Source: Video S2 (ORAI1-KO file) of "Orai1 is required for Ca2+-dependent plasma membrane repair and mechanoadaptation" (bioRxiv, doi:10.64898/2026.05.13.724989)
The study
The authors use human triple-negative breast cancer cell lines to study plasma membrane repair and responses to mechanical force, testing the caveolae-associated protein EHD2 and the plasma membrane calcium channel Orai1.

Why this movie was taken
It belongs to a set comparing wild-type, EHD2-KO, ORAI1-KO, CAV1-KO and mouse-EHD2-reconstituted EHD2-KO cells. By its file name, this one shows MDA-MB-231 cells with ORAI1 knocked out by CRISPR/Cas9. Cells transiently express R-GECO1.2 (red, cytoplasmic calcium reporter, brighter when calcium rises). An atomic force microscope cantilever with a pyramidal tip presses on one spot of a cell (maximum contact force 100 nN, held 20 s) during confocal imaging at 37 °C. Single panel, 23 frames; the printed clock runs from -33 to 114 s, about 6.7 s per frame if evenly spaced. Time zero is probably the start of indentation, but this is not stated. The indentation site is not marked in the two frames seen. Scale bar 5 µm.

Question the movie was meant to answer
Does the calcium reporter signal change around a local indentation in cells lacking ORAI1, and if so when and where?

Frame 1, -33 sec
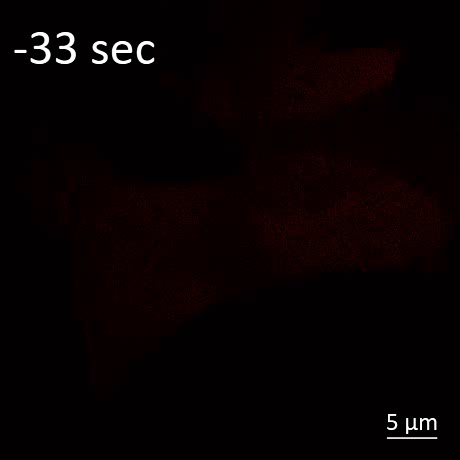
These breast cancer cells are resting with low cytosolic calcium, before the probable start of indentation. Cells like these generally hold free calcium near 100 nM, about ten-thousandfold below the medium, because pumps export it or load it into the ER. Orai1 normally opens when the ER sensor STIM1 detects store depletion and couples to it at ER-plasma membrane contacts. These cells lack ORAI1, so that main store-operated route should be missing, but stores, pumps and other channels should remain.

The pyramidal tip will load a small patch of membrane and cortex. Calcium could still enter through mechanosensitive channels such as Piezo1 or through a tear, or be released from the ER. In other cells, calcium entering a wound recruits repair machinery, so the test is whether a rise needs Orai1, and whether it stays local or spreads.

For now R-GECO1.2 is faint and diffuse throughout the spread, tapering cell bodies, with no hotspot or wave. The upper and right-hand regions are slightly brighter than the left, probably reflecting differences in transient expression or cell thickness rather than calcium. The reporter binds calcium with fairly low affinity (around 1 µM), so its dimness fits rest but could hide small differences.

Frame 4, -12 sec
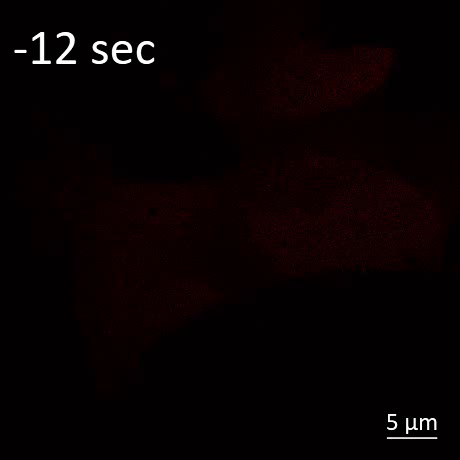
The ORAI1-null cells stay at rest: over these 21 seconds R-GECO1.2 remains dim and diffuse in each cell, with no local flash, travelling wave or lasting drift. The cells also keep their outlines, so there is no sign yet of contact or membrane damage.

A flat baseline means that any entry through leak and other channels is matched by pumping out of the cytosol, at least within the sensitivity of this reporter. It also argues against large spontaneous oscillations on this time scale, though slower ones, with periods of a minute or more, would not show in so short a stretch. The brighter cells keep their lead over the dimmer one, which supports the earlier reading that expression or thickness, rather than a passing calcium rise, sets the difference.

This gives a steady reference, so an abrupt, localised rise near time zero could reasonably be linked to the tip.

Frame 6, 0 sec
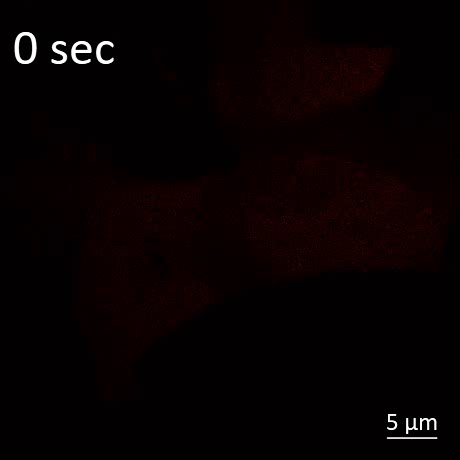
The ORAI1-null cells are being touched by zero, but calcium has not yet answered. A small void about 1.3 µm wide, absent at -6 s, opens in the left-hand body as cytoplasm is excluded from one spot. It is probably the tip pushing the cell surface down through the imaged plane; the companion CAV1-KO and EHD2-KO movies show a similar void first appearing at their zero. The left body is therefore probably the indented one, and printed zero lies at or just after contact.

R-GECO1.2 otherwise stays dim and diffuse from -12 through -6 to 0 s, with no bright rim around the void and no spreading front. In other cells, mechanosensitive channels open within milliseconds of stretch, but enough calcium must still enter and bind the reporter to lift its signal, so this scan probably caught only the first moments of loading. Store-operated entry would normally come later still, since the ER has to lose calcium and STIM1 has to regroup. The 20 s hold is therefore the informative window: an early rise would point to a tear, mechanosensitive channels or fast ER release.

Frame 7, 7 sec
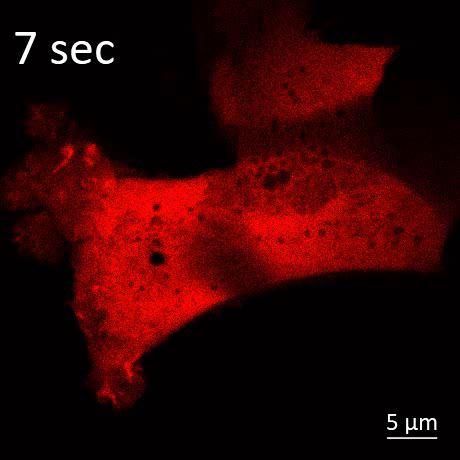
The ORAI1-null cells mount a large calcium response: between 0 and 7 s R-GECO1.2 jumps throughout the left- and right-hand bodies and the upper cell. A strong early rise therefore does not need Orai1. The rise is strongest in the left body, which holds the probable tip void: roughly 13- to 15-fold there, falling across the right body to about 5-fold some 25 µm away, and about 6-fold in the upper cell. This points to a source in or near the indented body, and a uniform detector change would not give such a gradient.

The moving front was missed. Buffered calcium diffuses slowly over 20 µm or more, whereas calcium-induced waves in other cells cover that distance in seconds, so entry at the tip probably recruits ER release. MDA-MB-231 cells have functional Piezo1 and raise calcium on gentle compression (PMC9016622); a tear would also fit, and the reporter cannot separate them. The upper cell is away from the void, so it may answer ATP, a junctional signal or cantilever-driven deformation.

The dim zone between the bodies rises in proportion and was dim at rest, so it simply holds less reporter in this plane. The void is now sharp, about 1.5 µm wide; the smaller dark spots are probably vesicles or vacuoles.

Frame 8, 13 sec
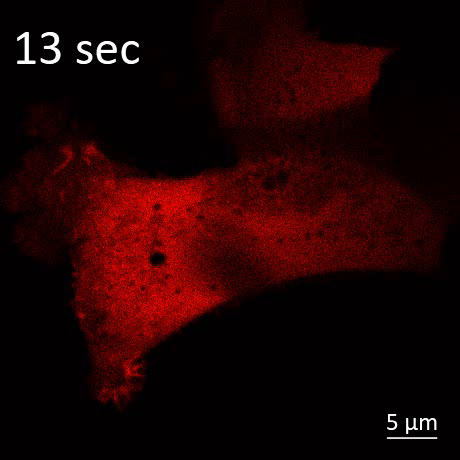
The ORAI1-null cells are already clearing calcium while the tip is still pressed in: the void keeps its size and place, yet within about 6 s of the brightest frame so far R-GECO1.2 falls to about half in the right-hand body and two-thirds in the upper cell. Continued pressing therefore does not keep calcium at its peak. SERCA pumps probably refill the ER while PMCA pumps export calcium, outpacing any remaining entry or release.

The indented left body holds on: within 3 µm of the void it keeps almost 90% of its signal, and the retained share falls with distance. A continuing source at the tip would do this, although reporter near saturation could also hide part of the fall there.

The thin left lamella fades strongly, while ridges at its edge and on the lower protrusion stay brighter, probably because membrane folds hold more cytoplasm. High surface-to-volume ratio would speed clearance there. A short transient fits missing store-operated entry, but it needs the wild-type comparison. The void marks where the tip probably sits, not whether the membrane tore.

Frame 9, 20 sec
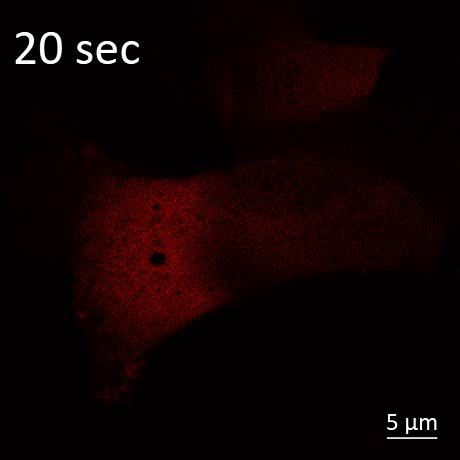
The ORAI1-null cells continue to clear calcium, and what remains is now centred on the tip. Between 13 and 20 s R-GECO1.2 in the left-hand body halves, while the right-hand and upper cells approach their resting dimness. Relative to rest, the signal is still about 6-fold within 3 µm of the void but only 4-fold at 6 to 9 µm and under 2-fold beyond 12 µm, a smooth slope whose centre lies about 1 µm from the void. This locates the stimulus, although the initial front was missed.

A local source still leaking calcium, through a small wound, stretch-activated channels or released ER calcium, would keep such a slope; slower pumping around the compressed spot could add to it. The fall under load shows that the source has weakened or pumps are winning: a large open tear would be expected to keep calcium high. The reporter responds steeply to calcium, so its fall may exaggerate the true drop.

The void keeps its size and place, so the tip is probably still in. The edge ridges dim too, so their brightness partly followed calcium. The indented cell shows no sustained plateau so far, consistent with missing store-operated entry but not proof of it.

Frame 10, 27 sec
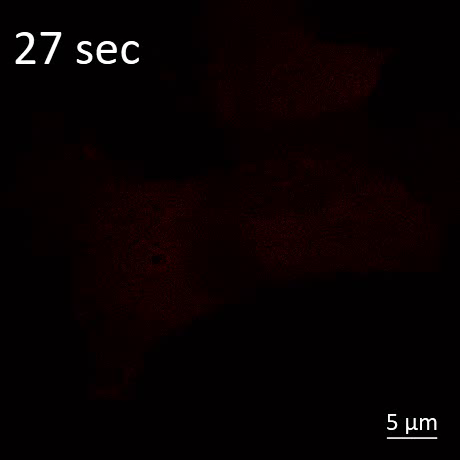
The ORAI1-null cells have brought cytosolic calcium back close to rest, and the tip has probably lifted: between 20 and 27 s the void in the left-hand body shrinks to about half its area and loses much of its contrast, as expected near the end of a 20 s hold. R-GECO1.2 collapses across the left body over the same interval, the last to stay high. It is not quite finished: a patch within about 3 µm of the contact site is still some 1.6 times its resting level, while the right-hand body has already slipped slightly below its own.

Unloading could have closed remaining stretch-activated channels or let a small wound seal, but the fall was already under way, so SERCA and PMCA clearance alone may explain it. A focus shift at lift-off could exaggerate the drop. A persistent open tear looks unlikely, since calcium falls fastest just where the tip was, and the cells keep a near-resting signal, which argues against massive reporter leakage.

The remaining shallow void may be a dent that has not fully recovered. In other cells store-operated entry builds over tens of seconds, so the next minute will show whether any late rise appears without Orai1.

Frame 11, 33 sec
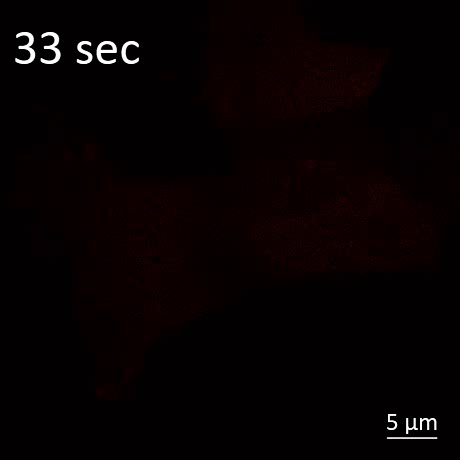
The ORAI1-null cells have settled back to low cytosolic calcium. Between 27 and 33 s R-GECO1.2 in the left-hand body fades by about a third and loses the faint patch around the contact site, while the right-hand and upper cells drop only slightly. The left body is again the dimmest, restoring the order seen before contact, so its remaining calcium load has largely cleared. This slow tail is expected as SERCA and PMCA work more slowly near resting calcium, though the reporter's poor sensitivity there could hide a small residual elevation.

The void has faded to a shallow mark, fitting a tip that has left and a cell surface recovering its shape; a permanent vacuole should have been as distinct here as the void was at 0 s, when the surrounding cytoplasm was just as dim. No second rise marks release. That argues against a large new tear during retraction, although a brief flash between frames could be missed. The lack of rebound also fits missing store-operated entry, but stores may not have emptied enough to call on it.

All three bodies now sit slightly below their pre-contact level. Calcium undershoot, a small focus change or some lost reporter could each do this.

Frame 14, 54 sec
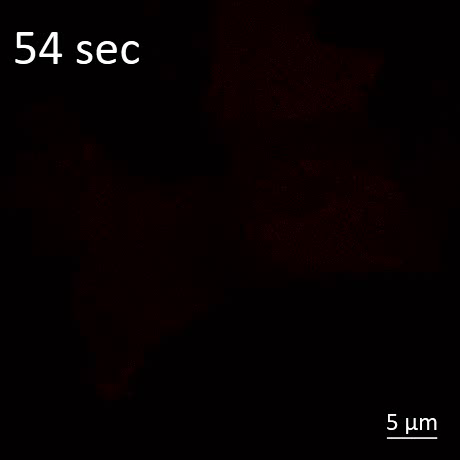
The ORAI1-null cells hold cytosolic calcium low: from 33 through 40 and 47 to 54 s, R-GECO1.2 stays dim and diffuse in all three cell bodies, with no second wave, oscillation or focal flash. The void at the contact site is gone by 47 s, so the indented surface has recovered without any lasting mark in this plane. So far the response is a single transient, and the upper cell's silence gives no sign of renewed signalling between cells.

The signal is not perfectly steady. Between 47 and 54 s the thick bodies dim a little together while thin margins, such as the upper cell's inner side, brighten. Calcium would not be expected to change in opposite senses in neighbouring regions at once, so a lower focal plane or flattening cells is likelier.

In other cells, store-operated entry would have had time to start by now, so this silence fits the loss of Orai1. It is weak evidence alone: SERCA may have refilled the ER enough to keep STIM1 inactive, and a plateau of a few hundred nanomolar could escape this low-affinity reporter. A persistent large tear is not evident. A small wound that resealed, or no wound at all, would look the same here.

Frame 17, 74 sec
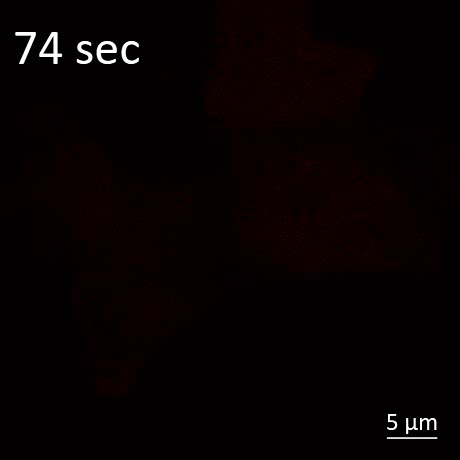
The ORAI1-null cells show no visible calcium change: from 54 to 74 s, R-GECO1.2 stays dim and diffuse in all three cell bodies, and the faint patchiness in the left-hand lamella is no larger than frame-to-frame flicker. Cytosolic calcium has now stayed low for about 40 s after a single transient, with no detectable late plateau or repeat spike.

The absence of further spikes should not be credited to the knockout. In HEK293 cells, ORAI1 is dispensable for receptor-driven calcium oscillations, which ORAI2 and ORAI3 can sustain, whereas calcium plateaus depend mainly on ORAI1 (PMC7229178). A brief stimulus that left no lasting IP3 signal is therefore the simpler explanation here, and the missing plateau is the feature that bears more on Orai1. SERCA can recapture only what remains in the cytosol, so the ER may still be partly depleted. A cytosolic reporter cannot show this; an ER calcium sensor or a second indentation would test it.

The indented body shows no delayed collapse or swelling.

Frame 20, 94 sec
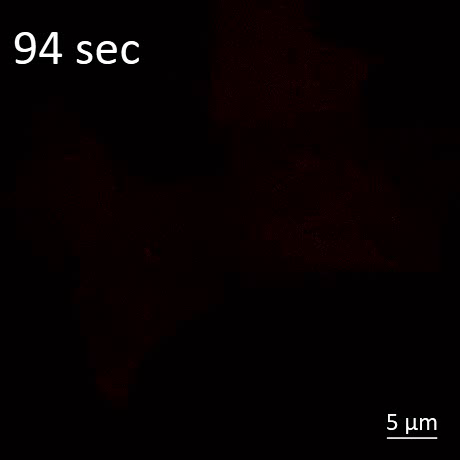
The ORAI1-null cells keep calcium low: from 74 through 80 and 87 to 94 s, R-GECO1.2 stays dim and diffuse in all three cell bodies, so cytosolic calcium has now been low for about a minute. At 94 s a tiny bright speck appears in the left-hand body about 1 µm from the centre of the former contact site. Its position is suggestive, but it is too small and faint to call a calcium release or a repair structure; a vesicle or debris would look the same.

The tip of the left cell's lower protrusion is now as bright as the body, whereas before contact it was much dimmer, and the upper cell's thin inner side has also gained signal. The thin parts have brightened while the thick bodies have dimmed, which fits a lower focal plane or flattening better than calcium.

The upper cell also moves: its pointed corner draws back by nearly 1 µm over these 20 s, while the lower edge of the left and right bodies stays put, so stage drift does not explain it. Contraction or ordinary migration could; with no calcium rise in that cell now, a fresh calcium trigger is unlikely.

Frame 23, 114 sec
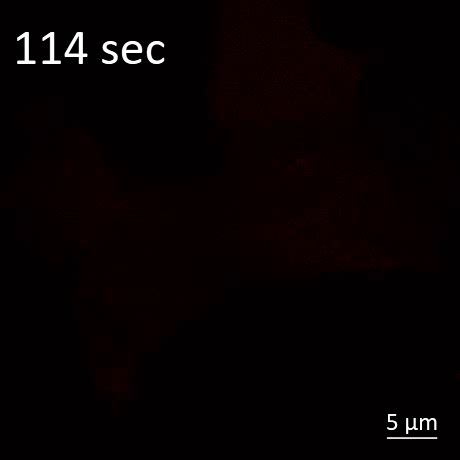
The ORAI1-null cells end the movie with calcium low: from 94 to 114 s R-GECO1.2 stays dim and diffuse in all three cell bodies. Cytosolic calcium has thus stayed low for about 80 s after one transient. The speck beside the former contact site is weaker at 100 s, barely visible at 107 s and gone by 114 s; it never spreads, so it is not a wave, and its nature stays open. The upper cell's corner draws back further, to nearly 3 µm behind its position at zero.

To the movie's question, these cells answer yes: calcium rises between 0 and 7 s across all three bodies, most strongly in the one holding the probable tip void, lasts longest around it, and is nearly cleared by 27 s. Orai1 is therefore not required to start the response. Whether it normally enlarges or prolongs it needs matched wild-type cells. ORAI2 or ORAI3 could also carry some residual entry.

The cells survive this far without obvious lasting leakage, but the thick bodies end roughly 40% dimmer than before contact. Flattening or a lower focal plane explains the brighter thin margins; bleaching or brief loss of reporter through a wound could add to the dimming. Calcium alone cannot show whether a wound formed and resealed.

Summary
Cells without ORAI1 still respond to force with one large, brief calcium rise. R-GECO1.2 is dim and flat from -33 to 0 s, as expected while pumps keep cytosolic calcium low. At 0 s a void a little over 1 µm wide opens in the left body, probably where the tip pushes down through the imaged plane. Between 0 and 7 s the signal jumps about 13- to 15-fold in that body, less with distance across the right body, and about 6-fold in the upper cell. Entry through mechanosensitive channels or a tear, probably spread by ER release, would fit; the reporter cannot tell these apart.

Clearance begins under load: the right and upper bodies fall sharply by 13 s, and by 20 s the remaining signal is centred on the void. The void shrinks at 27 s, as the tip probably lifts, and is gone by 47 s. Entry or release must have weakened while pumps, probably SERCA and PMCA, caught up. No second rise appears through 114 s. The left and right bodies share a continuous lower edge and may be one cell, so "three cell bodies" need not mean three cells.

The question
Yes: the calcium signal rises without ORAI1, within 7 s of the printed zero. It is widespread but not uniform: strongest in the body with the void and last to clear within a few micrometres of it. The 0 s frame shows probable contact, 7 s the rise, 13 to 27 s the decline, and 33 to 114 s the quiet aftermath.

The moving front fell between frames, and the tip site is inferred from a void that comes and goes with the 20 s hold; the companion CAV1-KO and EHD2-KO movies show the same. The single wild-type movie, sampled about every 20 s, is brightest at 20 s and still well above rest at 40 s. A longer response with Orai1 would fit that, but one cell pressed at a different site cannot establish it. Brief transients also occur in the other genotypes. The movie does not show whether the membrane tore, and reporter saturation may blunt the peak.

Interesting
First, the last calcium sits around the void: at 20 s about 6-fold over rest within 3 µm, under 2-fold beyond 12 µm. A weakening local source or slow pumping near the compressed spot could cause this. Confidence is high in the slope, moderate that the void is the tip, low in the source. Overlaying the tip, faster imaging, calcium-free medium and a membrane-impermeant dye would test it.

Second, the upper cell rises in the same interval though it lies away from the void. If it is separate and untouched, ATP or gap junctions could carry the signal. Confidence is moderate in the shared response, low in the route. A membrane marker, apyrase and gap-junction block would help.

Third, the thick bodies end roughly 40% dimmer than at -33 s while thin margins brighten, and the upper cell's pointed corner draws back nearly 3 µm after zero. A lower focal plane or flattening fits the opposite changes; bleaching, reporter loss or contraction could contribute. Confidence is high in the changes, low in their cause. A calcium-insensitive volume marker and unindented controls would separate these.

